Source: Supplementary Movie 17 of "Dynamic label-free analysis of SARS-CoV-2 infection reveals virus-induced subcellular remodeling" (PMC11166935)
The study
The authors use label-free holotomographic microscopy, which maps refractive index, with machine-learning segmentation to follow organelles in living human U2OS cells, with or without SARS-CoV-2 infection.

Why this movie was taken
It is a virus-free control. The cells express Syncytin-1, a fusogenic placental protein (the methods describe a doxycycline-inducible construct), so that effects of cell fusion can be told apart from effects of infection. The caption calls the cells U2OS-ACE2; the methods leave unclear whether this line also carries ACE2. Right: refractive index alone, brighter meaning higher index (more dry mass). Left: the same field with computed masks: nuclei cyan, nucleoli magenta, mitochondria red, lipid droplets green; the white outlines are presumably the cell masks. The colours are software predictions, not dyes. Images are maximum projections over about 8 µm in z. Frames are 12 min apart; the printed clock runs from 00h00 to 35h00, but its zero relative to induction is not stated. Scale bar 20 µm.

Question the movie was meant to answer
How do the cells and their nuclei, nucleoli, mitochondria and lipid droplets change, if at all, over time when Syncytin-1 is expressed without virus?

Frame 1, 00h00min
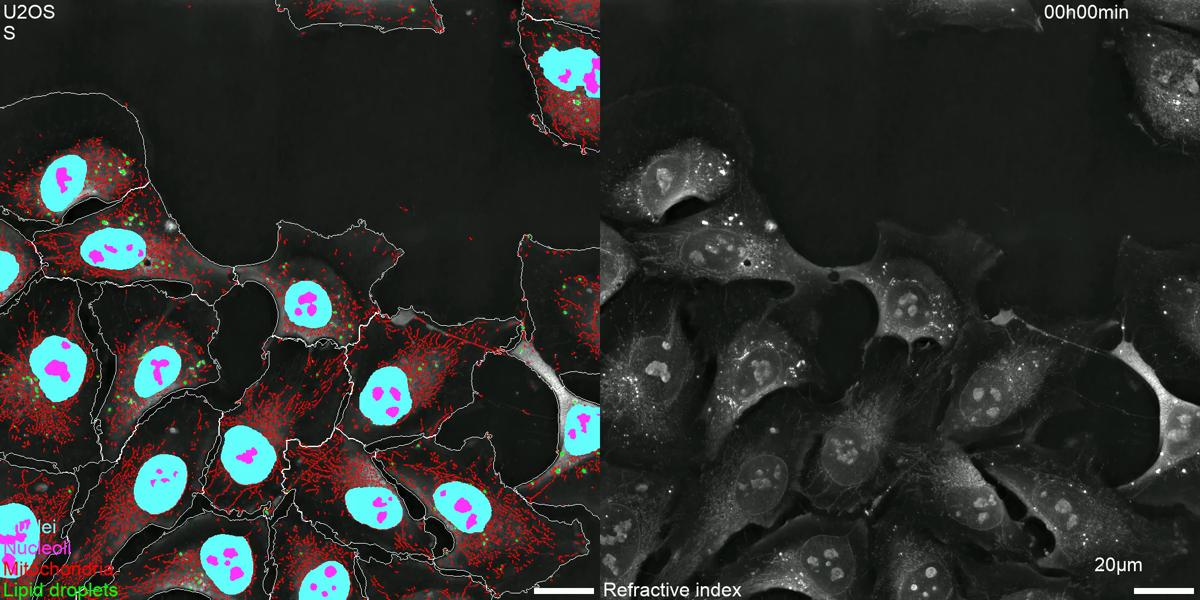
These U2OS osteosarcoma cells are still mostly separate, spread and attached, forming a loose sheet beside open substrate. Almost every outlined cell holds one oval nucleus; at the upper edge, one nucleus is coarsely mottled and lacks the discrete nucleoli of its neighbours, so that cell is probably condensing its chromosomes for mitosis, and its broad, lobed mask need not mean two nuclei. Neighbours touch along long borders, and that contact is what fusion needs. Syncytin-1 is a retrovirus-derived envelope protein that fuses trophoblasts in the placenta. From other work, it binds the amino-acid transporter ASCT2 on an adjacent cell (PMC11536146) and merges the two plasma membranes, pooling cytoplasm and nuclei. Without virus, the movie can test what that pooling alone does to organelles.

Inside, the cells look healthy. Each interphase nucleus carries one to several dense nucleoli, the sites of ribosome assembly, often irregular or lobed as expected in growing cancer cells. Mitochondria form threads that are crowded near the nucleus and fan toward the periphery, probably along microtubules, with shorter pieces in some cells. Lipid droplets, stores of neutral fat, are small and unevenly shared between cells. One narrow cell with a long process has a higher refractive index, probably because it is less spread and therefore thicker. The masks cannot show whether Syncytin-1 has reached the surface yet.

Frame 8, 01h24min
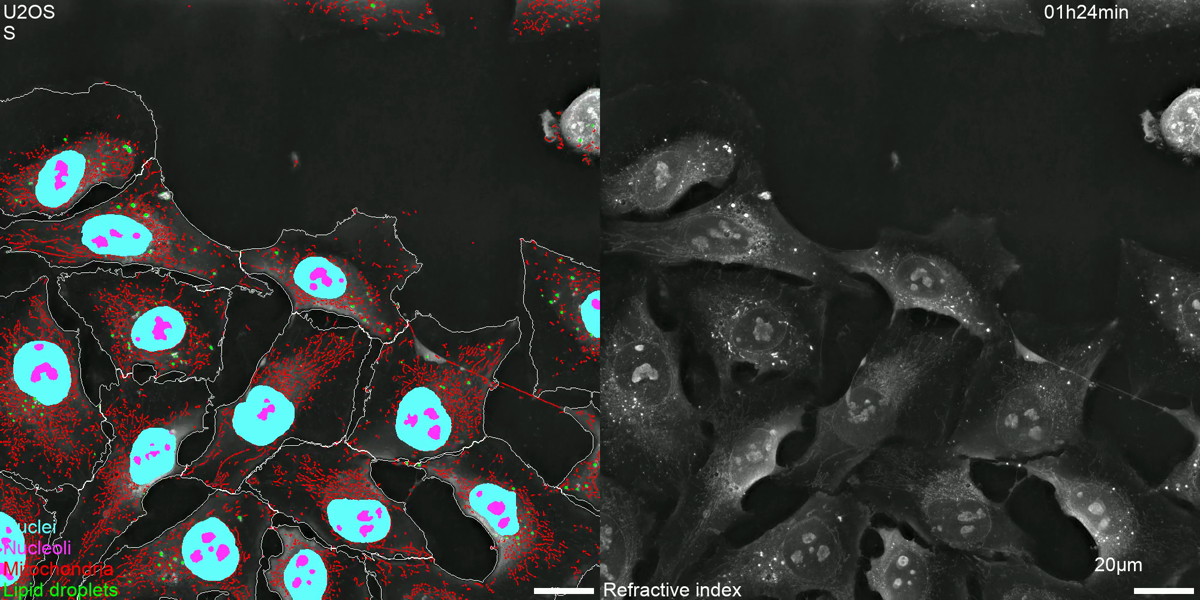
The sheet is remodelling by crawling, retraction and contact changes, and no fusion is visible yet: followed neighbours keep separate outlines, and most still show a single nucleus. Below the centre, one cell pulls in its margin after about 00h48 and becomes narrower and higher in index, probably because it thickens as it retracts. Nearby gaps widen, so some cells lose the contacts that fusion would require. The adjacent central cell stays polarised, with its nucleus at one end and mitochondrial threads running along its long axis, probably on microtubules.

The upper-edge cell with the mottled nucleus pulls in by 00h12 and is a dense, smooth ball by 00h24. At 00h48 a brighter, bar-like band crosses the ball, as condensed chromosomes would. By 01h24 its margin throws out irregular protrusions on one side and discrete nucleoli are back, so it has most likely passed through mitosis and is starting to respread; a sister cell would lie outside the field. The central cell's nucleolar mask nearly vanishes and returns between frames, so that is segmentation flicker, not nucleolar disassembly.

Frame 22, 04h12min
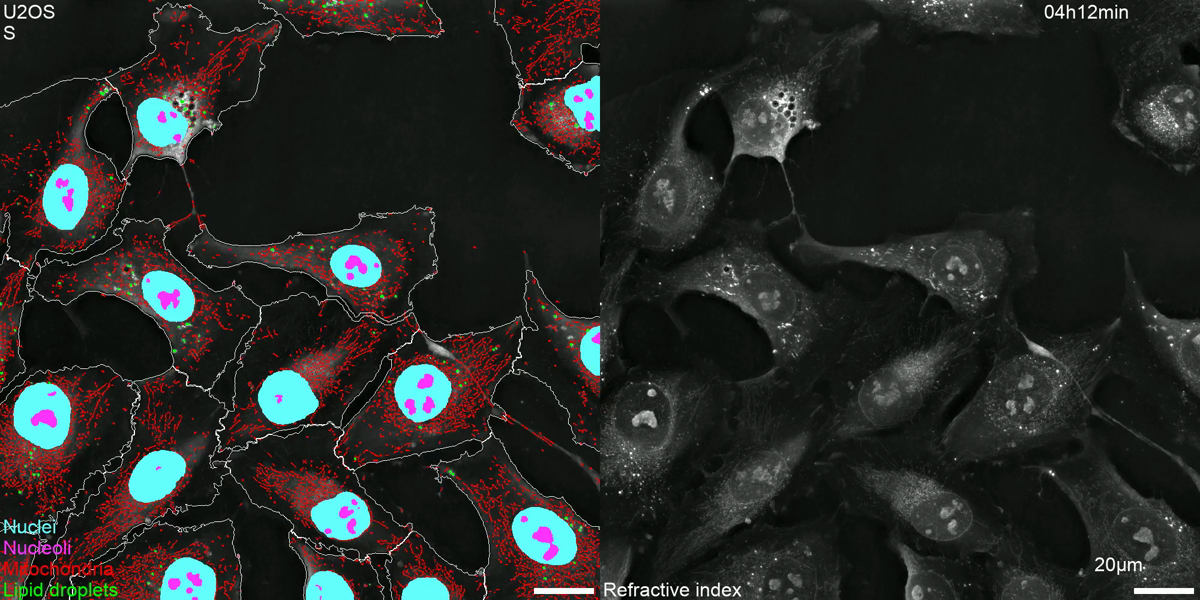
Cells are still moving as individuals, and no fusion is visible: followed neighbours keep separate outlines and a single nucleus each. The clearest mover is the second cell at the free edge, which repolarises. From 01h48 it extends a protrusion into open substrate, fills it with mitochondrial threads, and by 03h12 its nucleus follows. Its rear then detaches quickly, leaving by 04h12 only a thin tether to its neighbours, probably a retraction fibre. Actin-driven protrusion and rear contractility probably drive this, and they break contacts fusion would need.

The same cell gains low-index, round vacuoles beside its nucleus by 01h48, as the protrusion starts; they enlarge and seem to indent the nucleus. Lipid droplets would be high in index, so these are fluid-filled, perhaps macropinosomes or swollen endolysosomes. A dense particle lay over this region beforehand, so uptake is possible but unproven.

The upper-edge cell flattens steadily, its nucleus and nucleoli intact, as expected of a daughter that has left mitosis, and not of a dying cell. The narrowed, dense cells also respread, so their retraction was reversible.

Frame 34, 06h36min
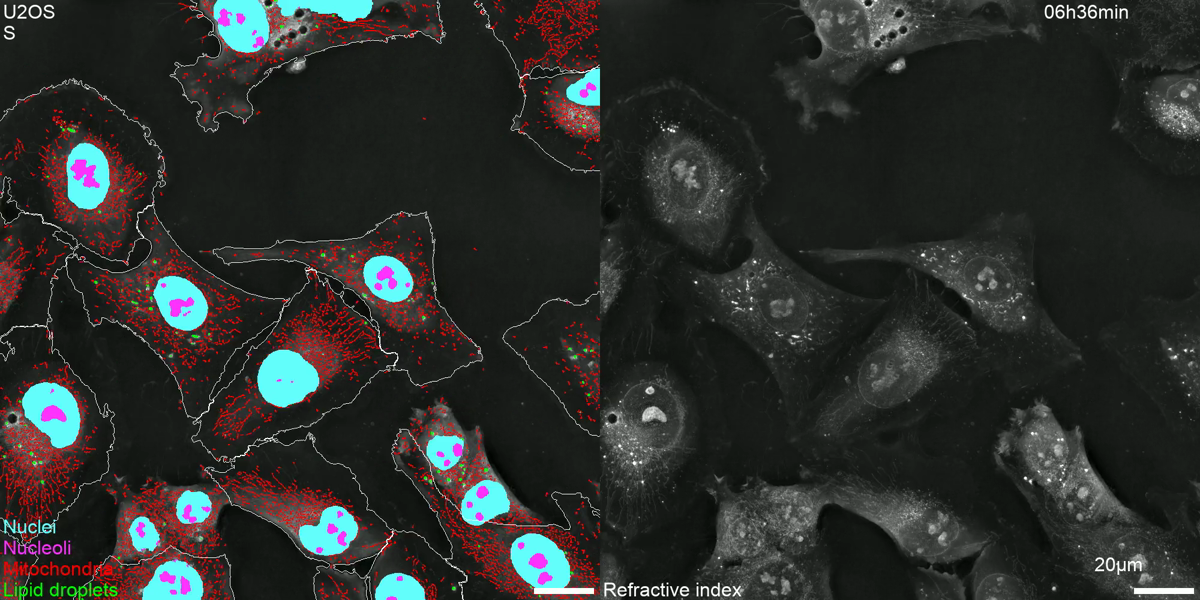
Two cells divide in this interval, and each leaves a pair of nuclei with no clear border between them. The right-hand neighbour of the central cell rounds up by 05h00, furrows by 05h24 and is a tight doublet at 05h36 to 05h48. The cell below and left of centre is still spread at 05h24, is a ball at 05h36, shows a metaphase-like chromosome bar at 05h48 and is two-lobed by 06h00. Rounding concentrates dry mass, hence the high index.

By 06h36 both pairs are flattening, with small nuclei and nucleoli again, as expected when ribosomal transcription resumes after mitosis. The right-hand doublet loses its waist by 06h00. Its daughters may have fused through Syncytin-1, the furrow may have regressed, or they may simply overlap in projection; shared cytoplasm is not proven.

The vacuolated cell loses its tether and moves toward the upper edge, keeping its vacuoles. A second nucleus now lies within or beside its outline, a possible but cropped fusion.

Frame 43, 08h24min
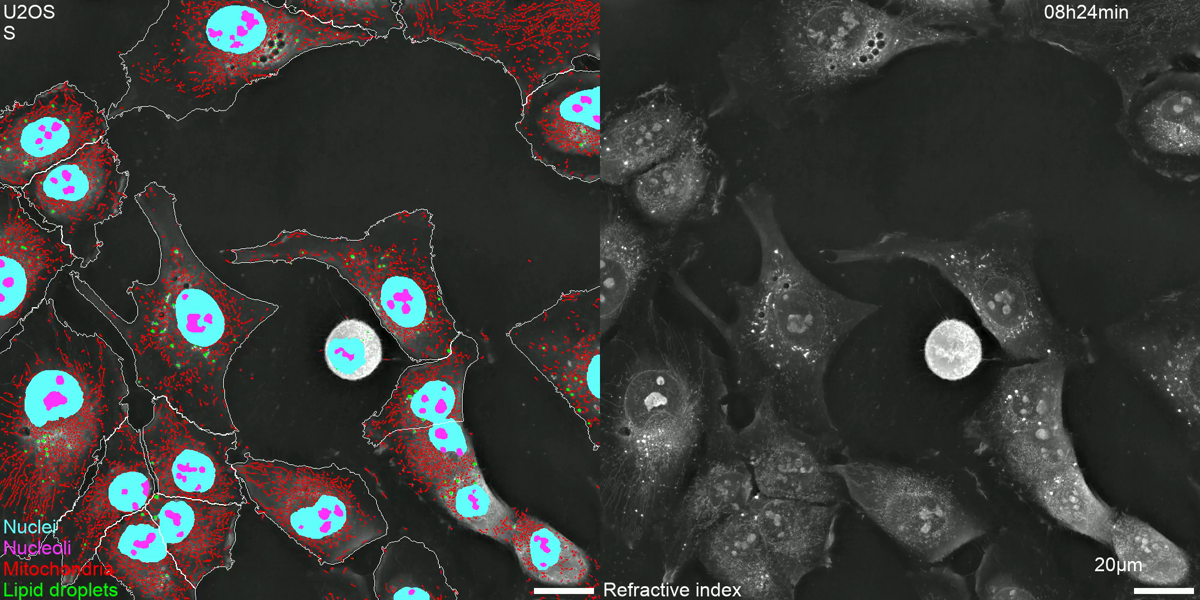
Division, not fusion, dominates this interval. Three cells divide, and the central cell enters mitosis. The upper-left cell is still spread at 06h48, round at 07h12 and a doublet by 07h36; at 08h24 its daughters are flattening with separate outlines and rebuilt nucleoli. The bottom-left cell divides by 07h12. The lower-right cell shows a metaphase-like bar at 07h48 and splits by 08h00. The central cell stays spread until 08h00, then by 08h24 is a ball with a bar of chromosomes, which the nucleolar mask misreads. Losing adhesion this quickly breaks its contacts. Its neighbours' divisions may be partly synchronous.

Borders are now visible between the earlier lower-left daughters, and outlines intermittently divide the right-hand pair, so the suspected fusion there looks less likely. The vacuolated cell now shows one nucleus, so its second was probably a neighbour's. One right-hand daughter now shares an outline with a newly divided neighbour's daughter, with no clear border in refractive index; this could be fusion, overlap or a mask error.

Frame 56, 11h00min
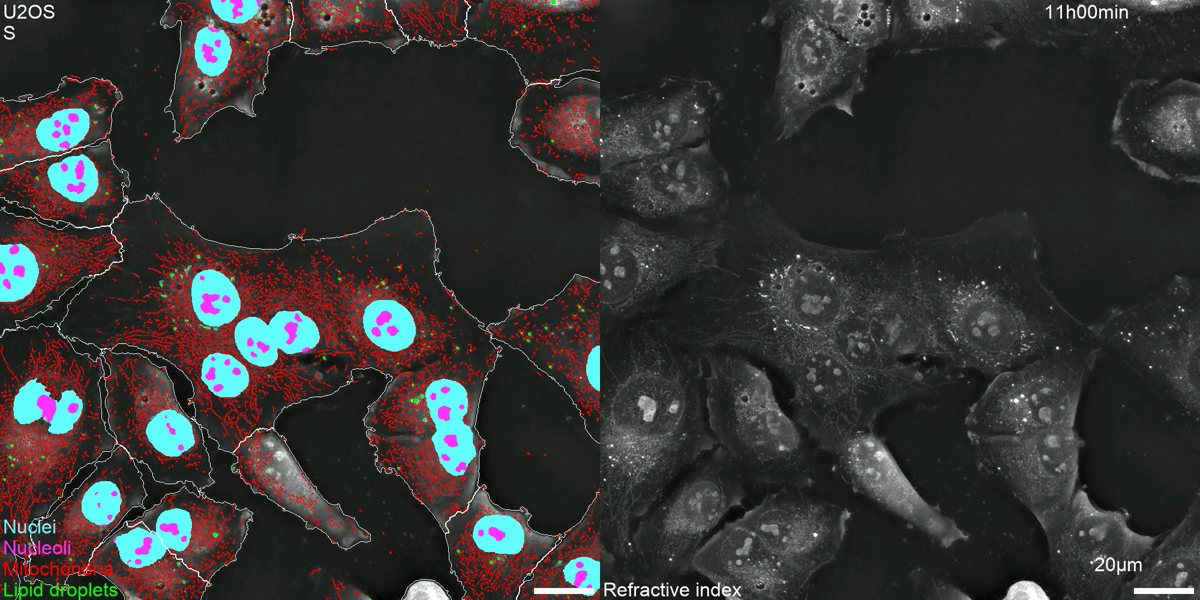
Fusion is now convincing: five cell bodies become one syncytium. The central cell divides by 08h48, and its lower-left neighbour rounds, then divides by 09h12. As their daughters respread, they rebuild contacts with each other and with two spread interphase cells. By 10h12 one daughter from each division shares an outline; by 10h36 the other central daughter and both spread cells have joined. Borders visible at 10h12 mostly disappear from refractive index, and mitochondrial threads cross the former boundaries, arguing against simple overlap. Syncytin-1 probably drives this, with respreading supplying the contact.

The five nuclei stay distinct and keep their nucleoli, but the two central daughters' nuclei draw together, perhaps pulled by microtubule motors. Lipid droplets remain concentrated near the two older nuclei, so mixing is incomplete. One dense daughter stays outside.

The vacuolated upper cell also divides after rounding by 09h12; vacuoles are visible in the respreading daughters, so they probably survived mitosis and were inherited.

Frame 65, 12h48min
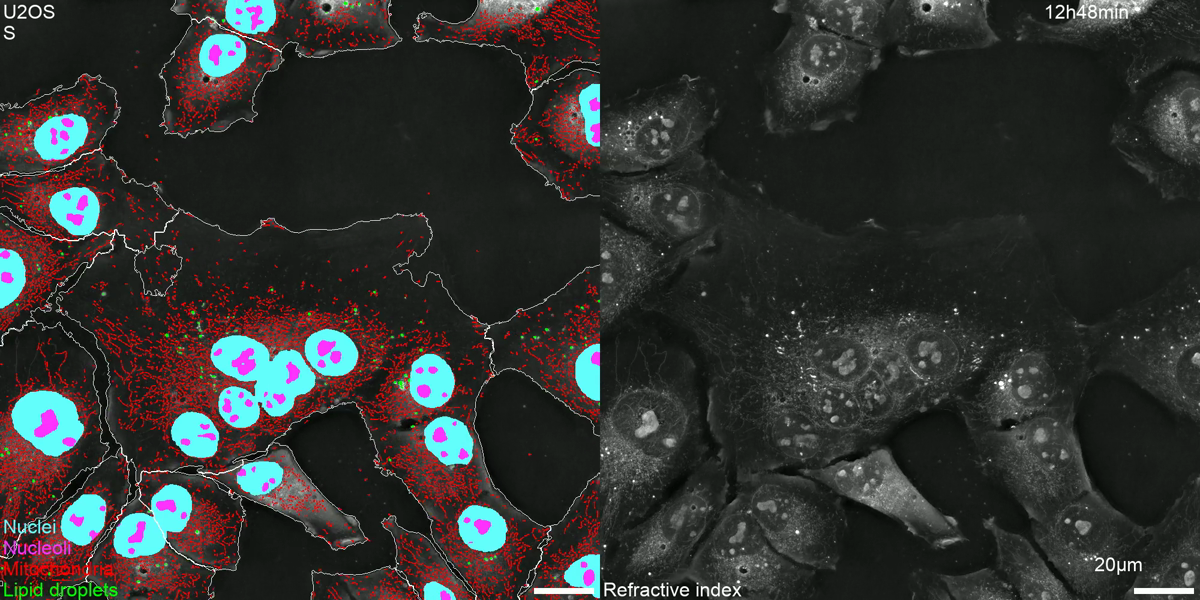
The syncytium recruits a sixth nucleus and begins organising itself as one cell. The spread cell at its lower left keeps its own border until 11h36. By 12h00 that border is open, mitochondrial threads fill the former boundary, and its nucleus then shifts toward the others. The rightmost nucleus also moves inward, closing most of the gap to the cluster. Dynein pulling on shared microtubules could gather them, as proposed in other syncytia. Each nucleus keeps its nucleoli, so the nuclei crowd without visibly merging.

Mitochondria concentrate around this cluster and thin out in the broad, low-index front, many now appearing as shorter pieces. Lipid droplets spread along the cluster's edge instead of marking only the two older nuclei, so cytoplasmic mixing has advanced.

By 12h48 the border with the right-hand pair also disappears, and its upper nucleus shifts toward the syncytium. Another fusion is likely, but needs later frames. The dense daughter touches the syncytium yet keeps its sharp index difference, arguing against cytoplasmic mixing.

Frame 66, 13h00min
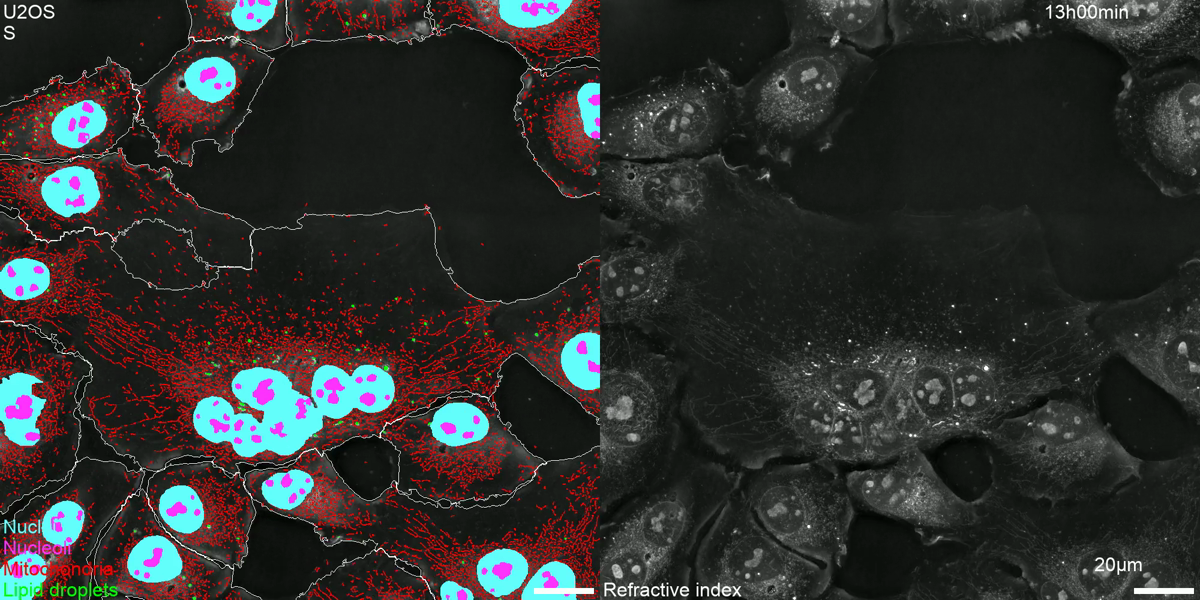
The syncytium enlarges by recruiting neighbours. The right-hand pair splits its fate: its upper nucleus apparently joins the cluster as a seventh, while the lower one now sits behind a clear border. That suggests the pair were separate cells. The left-edge cell also loses its border, and long, parallel mitochondrial threads run from it toward the cluster, favouring shared cytoplasm over overlap, so about eight nuclei now share it. The right-edge cell's outline is undrawn here, but a step in refractive index still separates it, so it is not counted.

Below, the separate cells at the lower right are replaced by one broad, low-index sheet with long mitochondrial threads and about three nuclei at the field's lower edge: a second syncytium has probably formed.

The central nuclei pack tightly and sit closer to the lower margin, consistent with microtubule-motor pulling. Their masks merge, but refractive index still shows separate rims and nucleoli. The dense daughter remains outlined but spreads and loses index, so its earlier contrast was at least partly shape.

Nuclei moved a median of about 9 µm here, against less than 2 µm in a typical 12-min step, so more time than the clock shows has probably passed and speeds are unreliable.

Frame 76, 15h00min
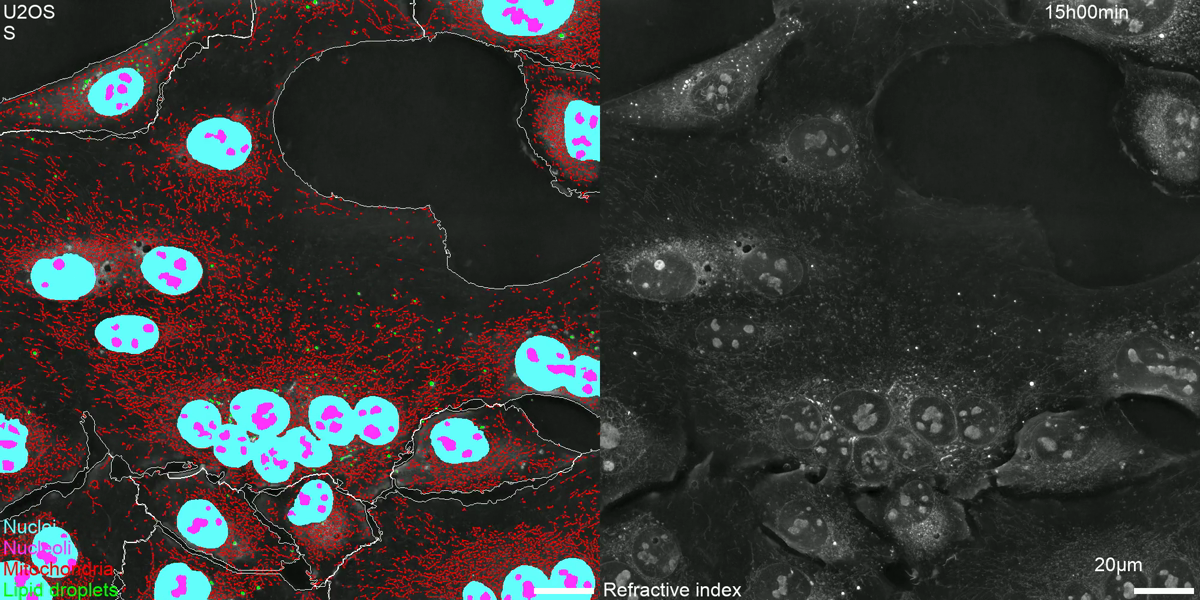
The syncytium is still recruiting, now from both sides. At its upper left, the neighbour with a vacuole beside its nucleus loses its border by 13h24, and the cell above it, still bounded at 14h00, opens by 14h24. Between 14h00 and 14h36 a dense, vacuole-bearing cell arrives from the left edge with no border drawn, and by 15h00 its perinuclear cytoplasm is merging with its neighbour's. Its large nucleus already differs from the rest: it holds one smooth, very dense sphere about 3.5 µm wide and smaller dots, not irregular nucleoli. On the right, the index step along the right-edge cell persists at 14h00 and is gone by 14h24. Up to about thirteen visible nuclei may now share one cytoplasm.

The newly added nuclei move inward but have not joined the central seven, which would fit gradual motor-driven gathering. The central nuclei loosen enough to be segmented singly, confirming that they never merged, and nucleoli persist throughout. Mitochondria now bridge the former boundaries, mostly as short, dispersed pieces. Lipid droplets are sparse and scattered here, but remain concentrated in the still-bounded upper-left cell, probably because pooling dilutes them. The dense daughter and lower-right neighbour stay outside despite contact, so touching alone is not enough.

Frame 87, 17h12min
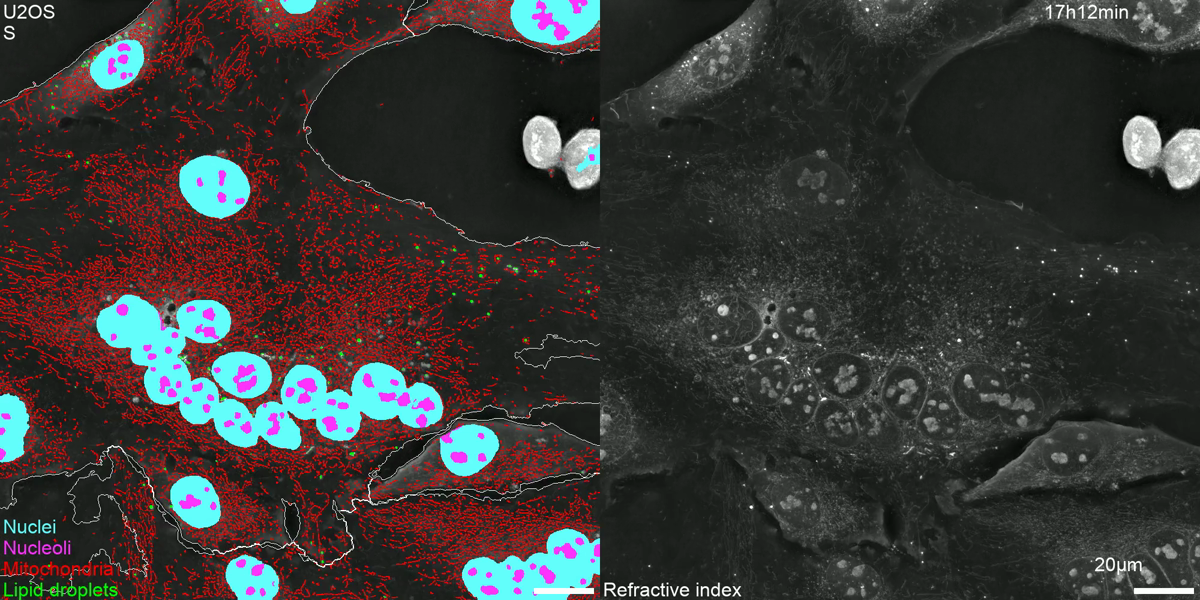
The syncytium is now reorganising more than growing: its nuclei are being gathered from several directions. The three upper-left nuclei first close around the vacuoles by 15h48, while the right-edge pair moves inward and meets the central seven by about 16h24. The left trio connects by 16h48, making an arc of twelve nuclei. The remaining upper nucleus drifts the same way but lags. This convergence fits dynein pulling on shared microtubules, though cytoplasmic flow could contribute. Separate rims and nucleoli persist, so the nuclei cluster without visibly merging. The large nucleus with the dense spherical body becomes paler and crossed by fine lines, probably folds of its envelope.

The droplet-rich upper-left cell is drawn open from about 15h24, but it keeps a higher index than the syncytium, with dark gaps along the contact at 15h36 to 16h00, so no fusion is shown. The lower-left neighbour's upper border fades at 17h12 while its other edges stay sharp. The dense daughter moves away.

Outside, the second syncytium at the lower right brings a tight row of about four nuclei into view by 17h12. The upper-right cell rounds by 16h24, shows a metaphase-like bar at 16h48 and is a doublet by 17h12, so division continues alongside fusion.

